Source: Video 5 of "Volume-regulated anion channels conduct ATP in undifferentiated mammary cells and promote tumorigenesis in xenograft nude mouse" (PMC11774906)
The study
The authors apply hypotonic (diluted) solution to breast cell lines and primary mouse mammary cells, image the ATP they release in real time, and test how drugs and culture treatments affect it.

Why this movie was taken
It belongs to the tests of DCPIB, a blocker of volume-regulated anion channels, here in MCF10A cells (non-carcinogenic human breast epithelial line) treated with cholera toxin (100 ng/mL). DCPIB was used at 100 µM with hypotonic stress. White signal is luciferin-luciferase luminescence, brighter where there is more ATP outside the cells; the cells themselves are not shown. Single panel. Images were acquired at 2 Hz, usually averaged over six. The printed counter runs from 51 to 600, probably in seconds. The dilution used, the times of solution changes and the scale are not stated for this movie.

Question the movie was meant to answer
Where and when does ATP luminescence appear in these cells under hypotonic stress with DCPIB, and how does it change over time?

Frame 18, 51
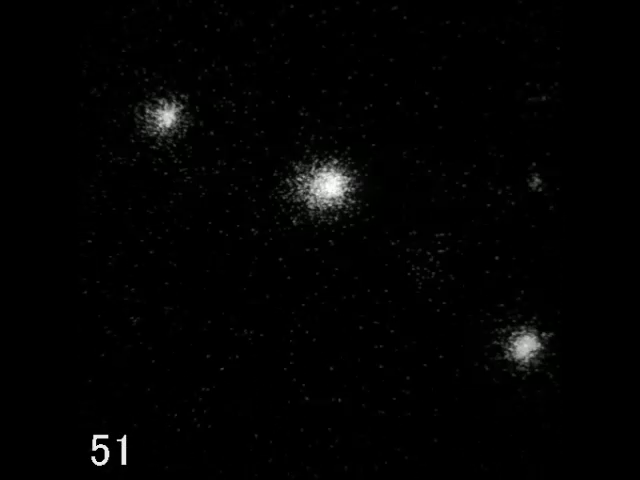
MCF10A mammary epithelial cells, unseen here, hold millimolar ATP inside while enzymes at their surface keep ATP outside very low, so any opened pathway lets ATP run out steeply. Luciferase in the bath turns that escaped ATP into light. In breast cell lines, hypotonic swelling usually gives a slow, diffuse ATP rise that needs LRRC8A volume-regulated anion channels; cholera toxin, which raises cAMP, shifts the cells to intermittent sharp releases, and DCPIB suppressed only the diffuse kind (PMC8401269). The sharp kind could use hemichannels, exocytosis or membrane rupture. DCPIB is not a clean test, because it also affects connexin hemichannels and mitochondria (PMC6900491). Released ATP can signal to neighbours through P2 receptors.

From clock 0 to 48 the cells release almost nothing. The faint background roughly halves between 36 and 42, probably because the medium is being replaced. Then, within one three-count step, three well-separated sites switch on at 51, each brightest at its centre and thinning outward, as expected for ATP diffusing from one cell or a small group. Two much fainter patches may be weak, starting or fading releases. This silent baseline and abrupt onset fit swelling about ten counts after the hypotonic solution arrived better than spontaneous release, although the solution change itself is not marked.

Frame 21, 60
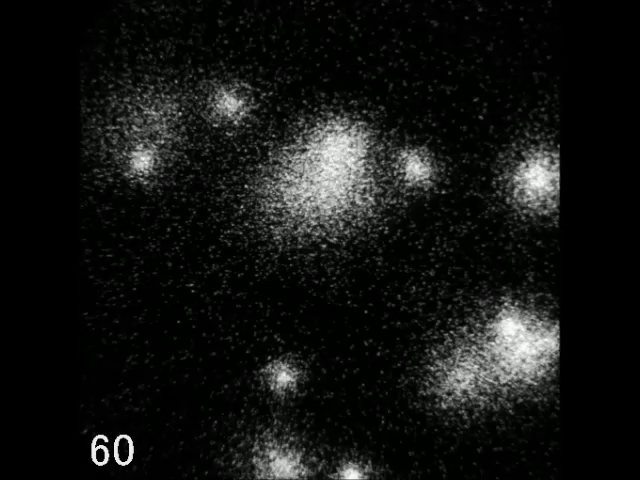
More MCF10A cells are now releasing ATP, one site after another. The faint site at the right edge was a release just starting, since it grew into a strong cloud; the other faint patch never formed a bright core. New point sources have opened beside the older clouds and far from them, including several in the lower field that was quiet.

Individual releases look brief. The first upper-left and central sources have lost their bright cores within about nine counts, while their ATP spreads into wide, dimmer clouds, as expected when efflux stops or falls and diffusion takes over. Overlapping clouds raise the luminescence between sites.

This scattered, asynchronous recruitment fits swelling cells with different release thresholds. ATP from neighbours could help trigger nearby sites, but distant ones argue against a single spreading wave. Transient channel opening, exocytosis or rupture could each give such bursts. If DCPIB is already present, it has not abolished release.

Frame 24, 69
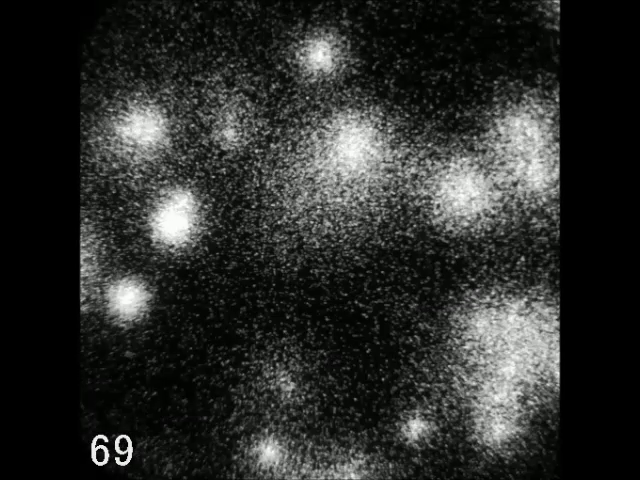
MCF10A cells are still being recruited to release ATP, now including the previously quiet left side and top of the field. Releases switch on abruptly: on the left, a site that was barely visible at clock 66 is the brightest in the field by 69, and another opens below it. Right of centre, a source appears by 63, peaks near 66 and is already broad and dimmer at 69, so its strong efflux probably lasts only several counts. The small source beside it had nearly gone by 63, so sites differ greatly in how much ATP they let out.

Fresh cores also arise within or beside older clouds, in the centre and along the right. Neighbours or repeated release by the same cells could explain this, perhaps helped by P2 signalling, but the isolated new sites need not depend on it.

Luminescence between sites has risen too, suggesting that ATP is accumulating in the bath faster than ectonucleotidases and dilution remove it.

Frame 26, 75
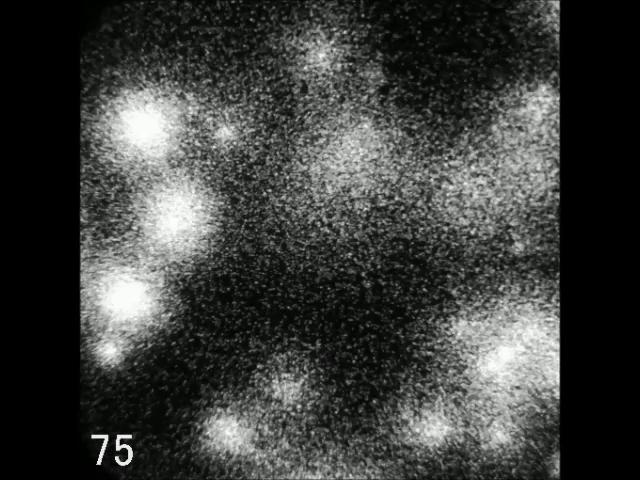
MCF10A cells differ in how long they keep releasing ATP, not just in when they start. On the left, the upper and lower sources strengthen through clock 72 and still have intense cores at 75, so their efflux probably continues to outpace diffusion. The source between them, which fired hard first at 69, reaches its greatest extent at 72 and has only begun to dim by 75. The top, central and upper-right releases fade into haze, so brief efflux is common but not universal.

New sites keep opening. One near the bottom replaces a fading neighbour at 72 and grows by 75. Another lights up by 75 at the fringe of the lower-left cloud, and a fresh core appears inside the old lower-right cloud. Firing beside existing ATP fits P2-driven recruitment, but staggered swelling thresholds could produce the same pattern. The area below the centre stays without a source despite faint ATP around it; its cells may be unresponsive, or sparse.

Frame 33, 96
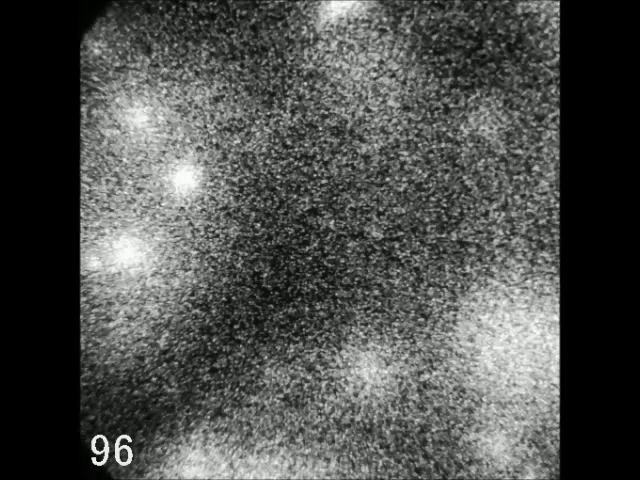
The MCF10A cells continue to release ATP in staggered bursts, while older ATP merges into a field-wide haze. The three strong left-hand sources lose their cores by about clock 84–90, so even the longer releases subside within tens of counts. Fresh cores then open inside that cloud, two by 93 and another by 96. Two of them are clearly offset from the earlier sources, which suggests newly recruited neighbours; the uppermost lies close enough to be a repeat release.

Kinetics still vary. A top-centre source is intense at 78 and diffuse by 90, an upper-right one is weak and brief, and the lower-right release strengthens to about 84 before fading. Two sources also appear below and right of centre at 78, and one persists weakly beyond 90, so at least part of that quiet region contains responsive cells.

Late firing within old ATP permits P2-driven recruitment, but delayed swelling thresholds remain possible. The rising haze suggests release still outpaces clearance, though diffusion also fills the gaps.

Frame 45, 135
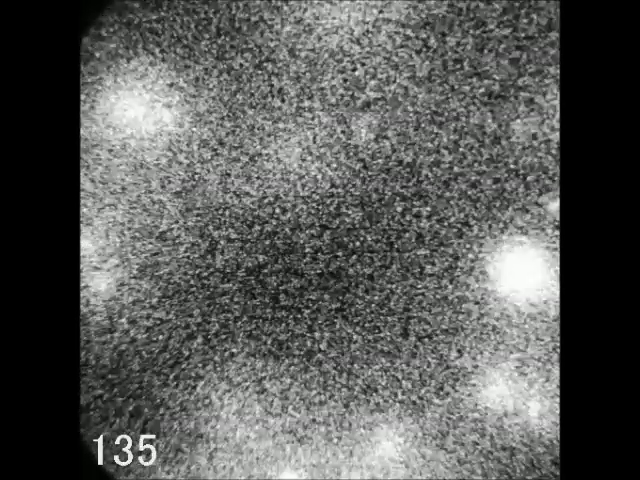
The MCF10A cells keep releasing ATP, but their activity waxes and wanes. Around clock 102 many sites fire together, including a close row in the upper left and two to the upper right of centre; most are diffuse by 108. A strong release near the bottom lasts longer, with a core from 102 to about 111, when several small sites also light up across the upper field. By 123 fewer bright cores remain, then several open at the lower right by 129.

The strongest release of the interval comes last: a site on the right, only faint at 129, is saturated by 132 and still the brightest in the field at 135. That cell or tight group is probably losing much of its ATP through a large conductance or rupture. Above the centre, a weak source at 117 gains a close neighbour by 123, consistent with local P2 recruitment but not proof of it. The upper left fires again at 117 and once more at 132, with the centre slightly shifted, so close neighbours are likelier than one repeating cell.

The haze between sites climbs to about 120 and then levels off, so release and clearance are now roughly balanced over the field, while the older lower-right and left clouds thin locally.

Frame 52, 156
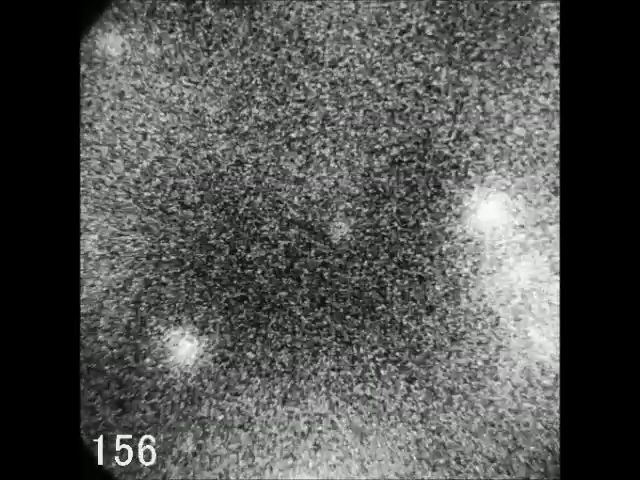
The MCF10A cells are releasing ATP from fewer sites at once, although new releases still begin. The large right-hand source keeps a nearly saturated core until about clock 150 and spreads into a haze by 156. Its efflux may therefore have lasted close to twenty counts, though saturation hides when it stopped. A site above it opens by 138, peaks near 141 and is diffuse by 147, the familiar brief burst.

At 150, two compact sources open on either side of the large cloud. The upper one grows and stays strong at 156, while the lower one fades. Their position and delay fit ATP from the large release recruiting neighbours through P2 receptors, but an isolated source that opens at lower left by 153, away from any bright cloud, shows that such a trigger is not always needed.

Weak sites near the centre and in the upper-left corner may be small, partial leaks. The old upper-left and left clouds thin further, as expected when dilution and ectonucleotidases outpace local release.

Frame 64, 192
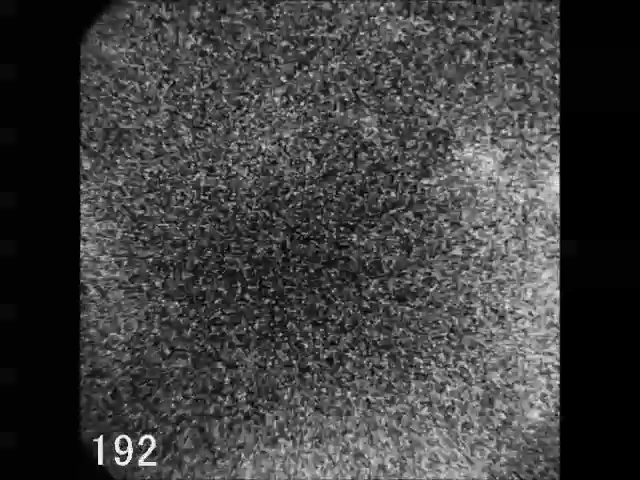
The MCF10A cells are winding down their ATP release: new sites still open, but they are mostly smaller and brief, and by clock 192 no strong core remains. Single sources appear at upper left by 162, near the bottom by 168, at the lower-right edge by 174 and, above the old right-hand cloud, at 180; most spread or dim within roughly 6–12 counts, and the last is fading at 192. The top-centre source seen at 174 gains an adjacent partner by 180, again compatible with local P2 recruitment, yet most late sites are scattered, and the large right-hand ATP cloud sets off no dense ring of new releases. The weak upper-left corner site lingers to about 174, more like a slow leak than a burst.

The haze also thins across the field, so clearance and dilution now exceed release. Swelling may be subsiding through volume recovery, or the responsive cells may be spent or desensitised. Slow block by DCPIB is possible, but its timing is unknown; declining luciferase activity could contribute to the dimming.

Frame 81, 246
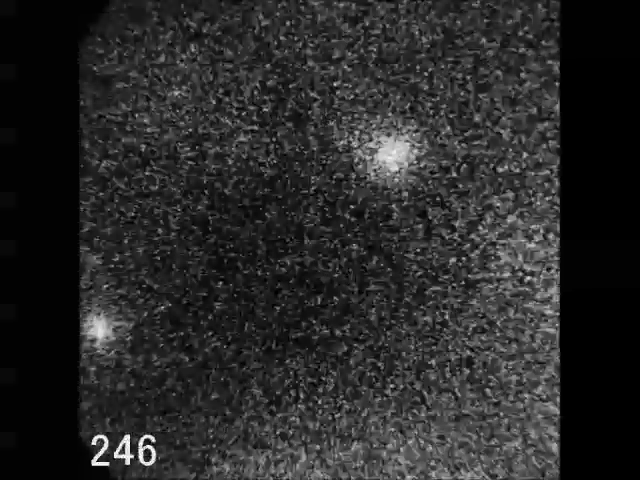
The MCF10A cells now release ATP as sparse, mostly isolated bursts, while the surrounding haze keeps thinning. The right-hand site that was fading at clock 192 brightens again by 201 in almost the same place, so one cell or immediate neighbours fired twice within about twenty counts; a lower-right site opens at 195. Both are diffuse by 210. Lower-left and bottom sources open at 204 and peak near 207, one follows at the top edge at 216, and a strong one in the upper left at 222–225 has dispersed by 237.

A source opens in the upper centre by 231 and a weaker one to its left at 237. By 243 an intense core sits just beside the first one's fading cloud, so a neighbour may have been recruited, perhaps through P2 receptors. A separate source that opens at the left edge at the same time has no such visible trigger.

"Winding down" therefore describes how often cells fire, but single bursts can still be strong. Those bright cores show luciferase still works, which weakens enzyme loss as the main reason for dimming. If DCPIB is present, it leaves a pathway capable of abrupt efflux, whether a DCPIB-insensitive channel, exocytosis or rupture.

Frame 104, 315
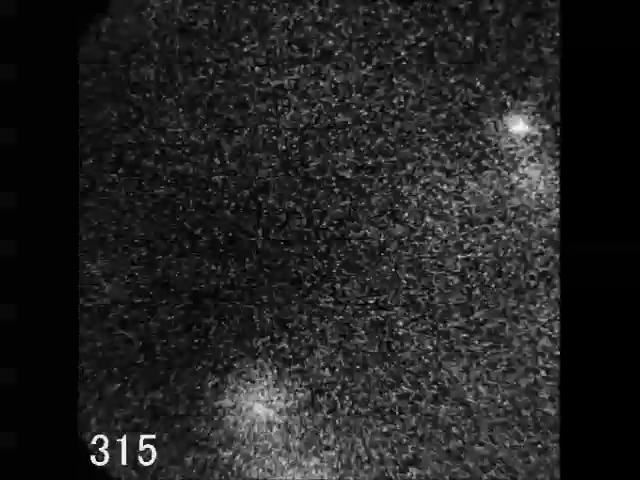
The MCF10A cells fire a local series of ATP releases in the upper field while scattered sites fire elsewhere. Beside the spent upper-centre source, two close sites open by clock 258. A stronger release opens at 261 and has a second core on its flank by 264, then a site farther right fires at 276–282 and an intense one beyond it at 285–291. By 315 the ATP there has dispersed and a compact source, with a weaker one next to it, is active near the right edge. This stepwise order is what neighbour recruitment through P2 receptors would look like. But well-separated sites fire during the same counts, at the left edge at 249, right of centre at 273 and at the lower right at 282–288, so coincidence among independently firing cells remains a fair explanation.

Near the bottom, a site active at 267–282 is followed by one at the lower edge, bright by 294–303. From 309 a strong release appears close to the first site, so the same cell may have fired again, or a near neighbour. Repeat firing would favour reversible channel opening or exocytosis over terminal rupture.

The left goes quiet once its edge sources fade near 255.

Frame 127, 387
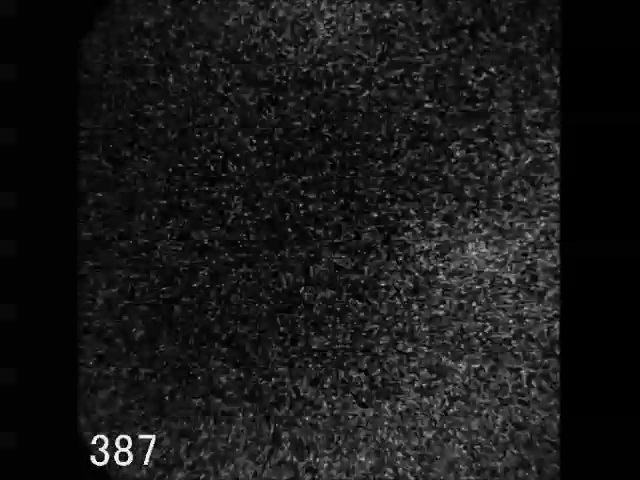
The MCF10A cells fire one more scattered round of ATP release, then fall nearly silent. By clock 327 sources are active at the top and left edges and at the lower right, and by 336–339 a strong one is open right of centre, while a weaker left-of-centre release is already diffuse. Cells in regions that had been quiet were therefore still competent, and these well-separated sites fit independent thresholds better than neighbour-to-neighbour spread.

Kinetics again differ. The lower-right burst has dispersed within about 12 counts. A site near the bottom instead fires twice: it is bright at 321–324, dims to a weak patch by 333–336, then becomes intense at 339 almost in the same place and still has a core at 351. Two bursts fifteen counts apart mean either a cell that can release again or two immediate neighbours; the first reading would argue against a single terminal rupture.

After new sources at the top edge at 345 and the right edge at 348, only a weak one appears, at 357. It persists as a faint core for about thirty counts, more like a slow leak than a burst, and by 387 just a faint patch remains there. Volume recovery, exhaustion or slow DCPIB block could explain this lull.

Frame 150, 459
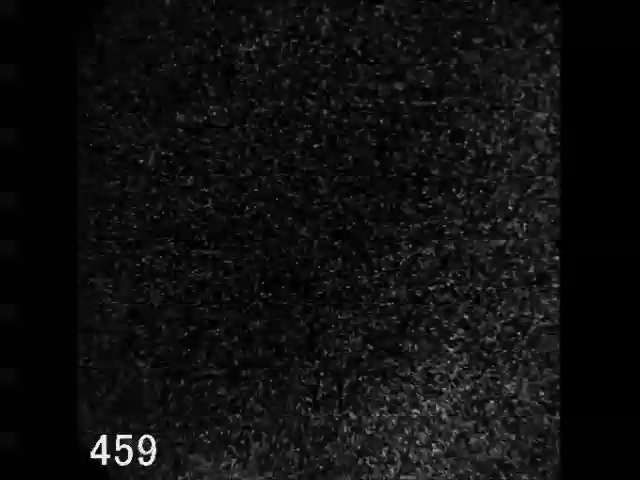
The MCF10A cells break their silence with another round of ATP release, then go quiet again, so the lull at clock 387 was a pause rather than complete exhaustion or block. No clear core is present at 399. By 411 two well-separated sources are active, upper left and lower right, and by 423 both are diffuse while two more have opened toward the left edge. By 432 these have faded too, and a close pair is active at the upper right with an intense source at the bottom right.

The bottom source arises at the fringe of the earlier lower-right cloud, and one left-hand site borders the upper-left cloud, so P2-driven recruitment is plausible there. The upper-right pair has no obvious prior trigger.

The pair disperses by 444, while the bottom source still has a weaker core and a faint neighbour appears along the lower edge. By 459 only thin residual ATP remains at the lower right. With so few events, this grouping could be chance firing by cells that are still swollen.

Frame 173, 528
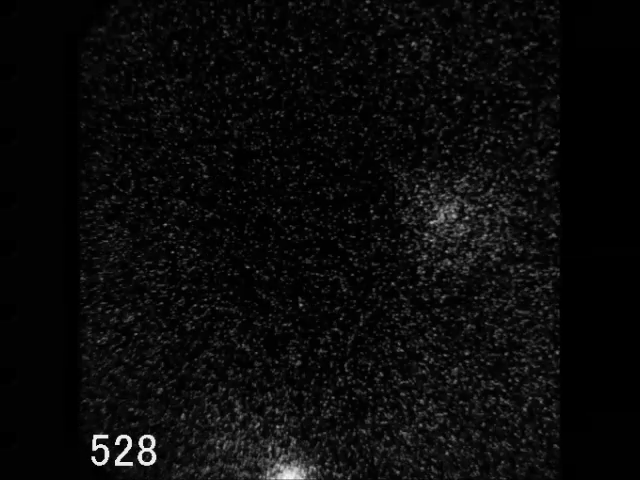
The MCF10A cells still release ATP, but now one or two sites at a time, about five clear bursts over nearly 70 counts. A left-hand source open from clock 465 has dispersed by 483, when another is active below it; that one is dimming by 492 but keeps a weak core to nearly 501. No core is evident at 504. By 516 two distant sites have fired, one near the bottom at 510 and a compact one on the right. At 528 the right-hand ATP has spread around a weak core, while an intense source sits at the lower edge, beside the fading bottom cloud.

That clear offset suggests a second cell rather than a repeat, and P2-driven recruitment is plausible. The left-hand pair could be linked the same way, though the gap between them is wider. The separate right-hand burst again needs no visible trigger.

Each burst still rises within a few counts and stands out from its surroundings as strongly as the early ones, so the decline probably reflects fewer cells reaching threshold more than weaker release per cell. The cores stay visible for about 15–20 counts, partly because less haze now hides them. Partial volume recovery or exhaustion of some cells could explain the falling frequency; gradual DCPIB block remains unproven.

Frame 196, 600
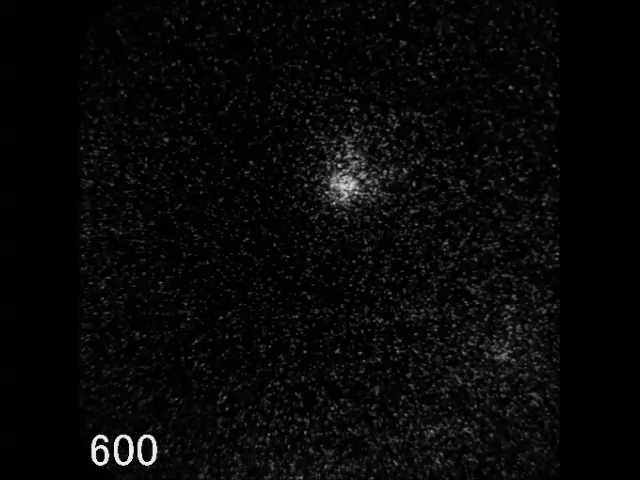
The MCF10A cells still release ATP at clock 600, as a slow sequence of single bursts scattered across the field. The right-hand release is diffuse by 540, while the bottom one keeps a core for a few counts more. A source opens at the left edge at 546 and is intense by 549, a weaker one right of centre is active from 555 and one at the lower right from 573, each far from the last. Such spacing fits cells with independent thresholds better than a travelling ATP signal.

The last event looks more local. A compact upper-centre source at 588 is followed at 597–600 by a core just below it, with the first cell's ATP still spreading above. The offset suggests that a neighbour fired, and P2-driven recruitment is plausible. The lower-right site, close to where a release opened at 282, keeps a weak core to 600, probably a tapering leak.

Release has thus become rarer without stopping. If DCPIB was present throughout, some abrupt efflux escapes it; without an untreated comparison, partial inhibition cannot be judged, and neither channel, exocytosis nor rupture can be singled out.

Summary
MCF10A cells keep ATP high inside and low outside, so any opened pathway lets it escape, and luciferase reports it as light. In breast lines, swelling gives a slow diffuse release through LRRC8A anion channels, while cholera toxin shifts cells to intermittent sharp releases; DCPIB suppressed only the diffuse kind (PMC8401269). Here the cells were almost silent from clock 0 to 48. At 51 three separate sites switched on, about ten counts after the background fell, probably as the solution arrived. Many sites then fired asynchronously, roughly 40 by clock 100, including the intense left-hand group at 75. Most bursts lost their cores within roughly 6–12 counts as ATP diffused outward, though some lasted about 20. Overlapping clouds built a field-wide haze that peaked around 120–138, when a very large release appeared on the right. By 192 no strong core remained and the haze was thinning, so clearance exceeded release. Release then continued at about eleven sites per 50 counts to 350, paused around 387, resumed from 402 and became rare after 450, persisting to 600. Volume recovery or exhaustion may explain the decline.

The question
The movie partly answers it. ATP luminescence appears at discrete points throughout the field, from 51, as abrupt local bursts rather than one uniform rise or travelling wave. Activity is densest from about 51 to 135 (frame 26), becomes diffuse haze by 192, nearly stops at 387 and persists as rare bursts to 600. If DCPIB was present throughout, it did not abolish release, which fits a sharp release that does not depend on the anion channels. How much it inhibited release cannot be judged without a matched untreated recording. A companion movie with no caption rises slowly and evenly to a peak near 310 without point sources, so the same assay can show the diffuse kind. Solution changes are not marked, so the roughly ten-count delay is inferred. Unseen cells leave source identity uncertain, and saturated cores limit comparison of release size.

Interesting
First, the bursts may be reversible release or rupture. In alveolar A549 cells, point bursts under hypotonic shock came from single cells that ruptured and took up propidium iodide, and similar spikes in mammary cells were noted there (PMC8307140). Against rupture alone, releases recur within a few percent of the field width of old sites about twice as often as chance predicts, as on the right at 180 and 201 and near the bottom at 321 and 339. Exact coincidences are no more common than chance, so small groups of neighbours could explain it. Confidence is low. Imaging labelled cells with propidium iodide would test it.

Second, new cores often open beside fading clouds, most clearly in the upper-right series at 252–291 and the pair at 588–600. Yet after clock 150 nearby releases do not follow each other more often than if their times were shuffled, although recruitment behind a fifth of them should have shown. P2 recruitment is therefore probably not the main driver; pairs too close to separate could be missed. Confidence is moderate. P2 antagonists or apyrase, with matched luminescence controls, would test it.

Third, activity became rarer, yet late cores stood out as strongly as early ones. Fewer cells may reach threshold while each release stays strong. Confidence is moderate for the falling frequency, low for the cause. Simultaneous cell-volume and ATP imaging, with and without DCPIB and cholera toxin, could separate volume recovery from drug effects.

